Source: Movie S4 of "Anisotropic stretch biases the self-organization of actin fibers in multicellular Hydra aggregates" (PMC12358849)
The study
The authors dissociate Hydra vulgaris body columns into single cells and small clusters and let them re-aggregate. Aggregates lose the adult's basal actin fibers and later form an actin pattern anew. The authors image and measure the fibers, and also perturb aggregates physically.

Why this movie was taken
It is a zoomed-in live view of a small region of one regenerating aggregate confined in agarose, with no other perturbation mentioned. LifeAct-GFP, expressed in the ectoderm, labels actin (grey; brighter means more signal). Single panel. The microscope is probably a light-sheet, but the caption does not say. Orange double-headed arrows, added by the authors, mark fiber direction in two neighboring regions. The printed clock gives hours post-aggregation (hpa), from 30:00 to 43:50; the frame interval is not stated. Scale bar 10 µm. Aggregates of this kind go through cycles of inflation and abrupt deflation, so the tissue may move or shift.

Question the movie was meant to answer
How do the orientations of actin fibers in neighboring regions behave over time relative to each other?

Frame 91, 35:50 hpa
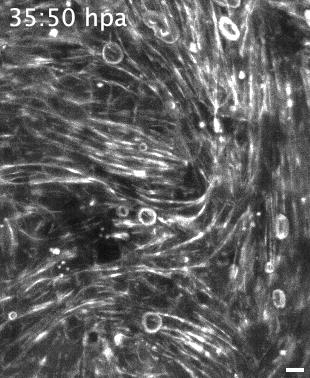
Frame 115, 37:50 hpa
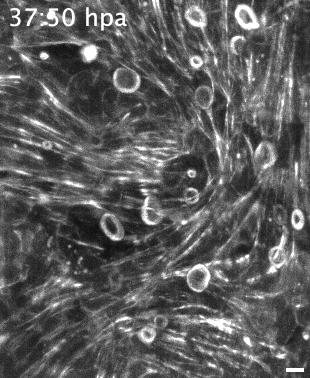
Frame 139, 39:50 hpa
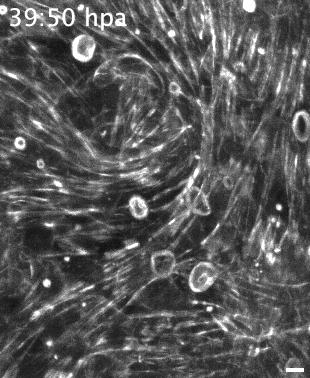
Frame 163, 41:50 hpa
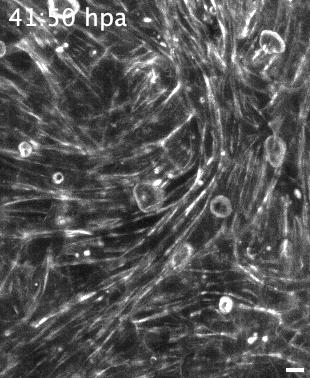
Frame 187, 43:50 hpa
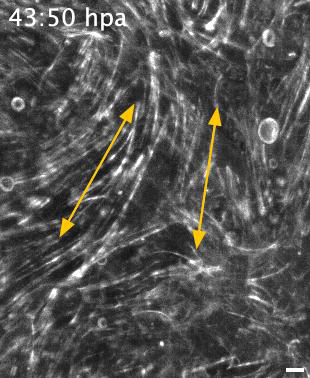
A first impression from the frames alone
Fibers around the inner center form a nearly closed loop, possibly a local full-turn (+1) vortex rather than a simple half-turn defect. Seen: from about 38:55 to 40:40, oblique fibers pass one side of the dark center, flatten below it, rise beside the tract, and a separate arching bundle caps it. By 41:10 the cap and center have shrunk to a compact whorl of short fibers. Inference: outside the arch the fan gives a half-turn winding. A loop drawn inside the arch could wind once fully, which would require a compensating minus-half site between arch and fan. A vortex-like +1 site would differ from the aster-like +1 sites linked to heads in other Hydra work. The notes call this site only a half-turn defect.

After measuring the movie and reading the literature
Curling fibers: probably two half-turn swirls
In one region of one lump of re-aggregated Hydra cells, actin fibers curl most of the way round a dark patch for a few hours; the curl is not a compact full vortex, and is slightly better described as two half-turn swirls about 30-45 micrometres apart than as one, though measurements inside the fiber-poor patch leave this open.

Two tests this claim needs could not be run: a depth stack showing that the arch lies in the same basal layer, and a whole-aggregate view following the site. Everything below is about one site in one projected crop.

When Hydra cells re-aggregate they rebuild aligned muscle-like actin fibers, and where patches disagree the pattern contains defects. The first reader saw fibers nearly encircling a dark patch and asked whether this is a full-turn vortex or a half-turn.

The curl is there. Fan fibers pass the patch, flatten below it, rise beside the tract and are capped by an arch from about frame 128; by frames 151-160 the arch is a compact whorl, beside a dark patch that persists. No splice affects these frames.

The compact whorl is not a vortex. After a check on synthetic patterns, circles centered on it gave +1/2 in 76 of 94 cases, 0 in 14 and +1 in 4. Averaged maps from frames 142-170 show a second +1/2 at a U-turn below the patch in 8 of 8 blocks, and a wandering -1/2 near the arch's left end; exactly this trio appears in only 4 of 8. Before frame 142 the pattern is not clean.

A loop round both positive sites gave +1 in 46% and +1/2 in 53% of 87 single-frame loops (29 frames, three nested sizes). Changing settings moved +1 between 31% and 67%. The same ellipse gave +1 in 0 of 45 early loops and 0 of 1681 placements elsewhere. The site is thus unusual, but it and the loop were chosen by eye, and a blind scan found weaker +1 sites elsewhere. The +1 loops cross a fiber-poor region with low order. I therefore give a split +1/2 pair about 0.5 and a single +1/2 about 0.33; layering in the projection remains possible.

In another aggregate, S2, a larger concentric ring shows +1 winding in 4 of 4 sampled frames from 1 to 19 and rarely later. It differs in size and form, and projection geometry is not excluded. S5 and S10 were viewed only.

The paper uses S4 only for domain fusion, but shows unfused -1/2,+1/2 pairs late and counts +1/2 pairs. The nearest result, PMC11925399, follows +1/2 pairs at the future foot of fragments; PMC8872179 reports merging horseshoe-like defects there. What is left is one probable live example in an aggregate. Its cause and fate are untested.

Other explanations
1. One real +1/2 (the whorl), with the other +/- pair interpolated across the unlabelled patch: about 0.33. For: +1/2 on 53% of pair-enclosing loops in single frames, low order on +1 loops. Against: the U-turn has visible fibers on both sides and appears in 8 of 8 blocks.
2. One compact vortex-like +1: about 0.05. Against: 76 of 94 whorl-centered circles give +1/2 and only 4 give +1.
3. Overlapping layers, fold or bulge in projection: about 0.12, untested. The paper states its microscopy images are maximum-intensity projections, and the whorl looks netted, with crossing fibers.
4. Drift, splice or display artefact: very unlikely; holds are only at the ends and the feature is visible in raw frames.

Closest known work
Nearest: PMC11925399 (opened by keyword): in regenerating Hydra fragments a pair of +1/2 defects comes together at the future foot and an aster +1 forms at the head, followed live. Same: paired +1/2 in ectodermal actin. Differs: fragments with inherited fibers and known axis.
PMC8872179 (opened by keyword): two horseshoe-like defects emerge and merge at the future foot, in tissue strips.
PMC12358849 (source, opened): +1/2 pairs and unfused -1/2,+1/2 pairs in aggregates, late and fixed.
PMC11740953 (opened by keyword): compression adds aster +1 and -1/2 defects.
PMC9349251 (opened by keyword): aster defect at every new head site.
Left as new: one probable example of such a pair with a nearby -1/2, seen live in an aggregate ordering from scratch. Five Hydra searches showed no title or opening on a vortex-type +1 in Hydra ectoderm; the 2021 Maroudas-Sacks paper cited by these was not read.

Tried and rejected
Single-frame maps at sigma 5 gave many spurious pairs in the patch and in vesicles. Circular loops gave unstable charges around the elongated pair, so ellipses were chosen after seeing the defect map; this favors the pair reading. The S2 scan at sigma 8 was too noisy, with scattered +1 calls; sigma 14 at larger radii was kept. Rejected: a compact +1 at all radii. Not established: +1/2 at all radii (the reader's refutation), which holds on 76 of 94 whorl-centered circles but on only 53% of pair-enclosing loops.

